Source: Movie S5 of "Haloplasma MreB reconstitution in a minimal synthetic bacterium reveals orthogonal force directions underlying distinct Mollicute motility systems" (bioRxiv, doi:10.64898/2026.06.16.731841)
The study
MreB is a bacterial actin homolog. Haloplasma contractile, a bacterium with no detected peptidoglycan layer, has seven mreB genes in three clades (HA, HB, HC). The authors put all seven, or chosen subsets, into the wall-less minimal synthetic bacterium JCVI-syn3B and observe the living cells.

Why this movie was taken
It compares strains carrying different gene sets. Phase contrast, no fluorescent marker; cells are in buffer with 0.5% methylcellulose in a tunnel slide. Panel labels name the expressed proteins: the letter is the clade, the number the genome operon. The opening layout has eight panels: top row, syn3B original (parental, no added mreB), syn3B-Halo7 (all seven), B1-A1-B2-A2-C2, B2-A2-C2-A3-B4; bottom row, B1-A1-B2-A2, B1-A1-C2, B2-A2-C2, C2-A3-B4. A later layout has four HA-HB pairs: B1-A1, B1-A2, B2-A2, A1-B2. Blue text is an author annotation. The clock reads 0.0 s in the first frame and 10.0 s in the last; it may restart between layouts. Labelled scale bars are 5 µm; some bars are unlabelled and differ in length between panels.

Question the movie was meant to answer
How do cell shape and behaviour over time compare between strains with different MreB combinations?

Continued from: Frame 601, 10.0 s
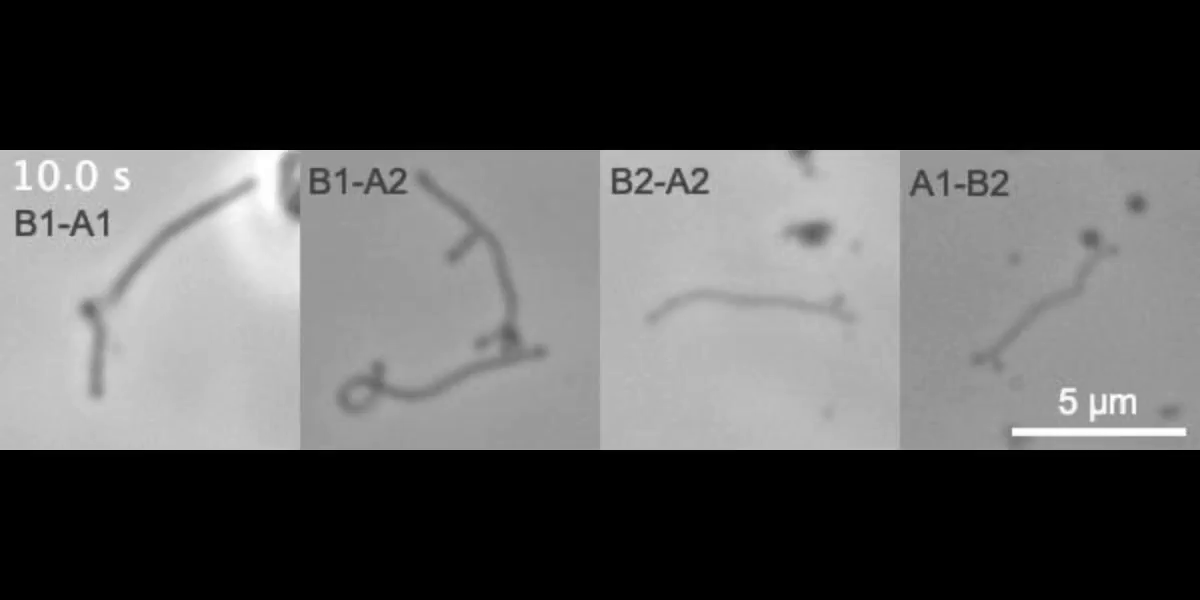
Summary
Haloplasma MreBs give wall-less cells an elongated shape and, in several strains, active bending. Parental syn3B cells stay compact and only jiggle, as expected when membrane tension acts without a wall. MreB filaments under the membrane probably support it and change its curvature or twist, though no filaments are visible here.

In the first layout, all engineered strains contain filaments at 0.0 s, and most bend within fractions of a second. Bends also travel: a fold in B1-A1-B2-A2 moves back, then runs to the free tip by about 3.5 s; B2-A2-C2-A3-B4 shuttles a fold along its short arm; and B1-A1-B2-A2-C2 sends corners tipward from 2.7, 4.8 and about 5.5 s. Halo7 builds a hairpin by 5.1 s and slides its tail lengthwise about 7 µm from 1.4 to 3.6 s, then again past a clump by 10.0 s. C2-A3-B4 stays a finely wavy thread, probably a static left-handed helix.

In the second layout, four HA-HB pairs form filaments. The B1-A2 cell coils by 2.6 s, loops at 4.2 s, and moves a loop tipward between 7.6 and 8.8 s. B1-A1 forms a corner at 4.6 s, tightens it into a probable small loop by 5.1 s and holds it to 10.0 s. No cell shows sustained swimming.

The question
The movie answers partly. Shape differs clearly at both 0.0 s frames: round parental cells, very long kinked Halo7, long curved four- and five-gene filaments, shorter or bead-bearing three-gene cells, wavy C2-A3-B4 threads, and filaments from single HA-HB pairs. Behaviour differs too: comparing 0.0 and 5.1 s shows strong bending in most multi-gene strains but little in C2-A3-B4. Among pairs, B1-A2 is most active and B1-A1 changes rarely but sharply. B2-A2 and A1-B2 fluctuate by up to about 1 µm and sometimes snap between shapes, but form no loops, and a thermal part cannot be excluded. So elongation, helicity and activity are separable, and C2 is not required for elongation or activity. About one cell per strain, 10 s of viewing and possible attachment prevent a firm ranking or a verdict on swimming.

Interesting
1. Bends travel toward a free end in B1-A1-B2-A2-C2, B1-A1-B2-A2 and B1-A2, and in B1-A1-B2-A2 and B2-A2-C2-A3-B4 they also reverse. MreB state changes may spread between neighbouring segments; an elastic curl escaping off an end explains the tipward runs but not the reversals. Confidence is moderate. Track curvature in many unattached cells, compare ATP-depleted cells or ATPase mutants, and image fluorescent MreB.

2. B1-A1 stays still, turns a corner into a tight, partly out-of-focus turn within about half a second, then keeps it for 5 s while its visible length drops by about 1 µm. Its MreB may switch cooperatively between stable states and store the bend as a loop, but sticking to glass could also hold it. Confidence is low to moderate. Record for minutes on non-stick surfaces with imaging in depth, and straighten the turns with optical tweezers to see whether they return.

3. B2-A2-C2 folds and loops, whereas B2-A2 only flexes. C2 may boost this pair, although B1-A2 loops without it and C2-A3-B4 is static with it; the B2-A2 cell is also short, which alone limits bending. Confidence is low because cells vary. Titrate C2 in the B2-A2 strain, measure protein levels, and compare bending rates in many cells of matched length with ATP-depleted controls to separate thermal rippling.

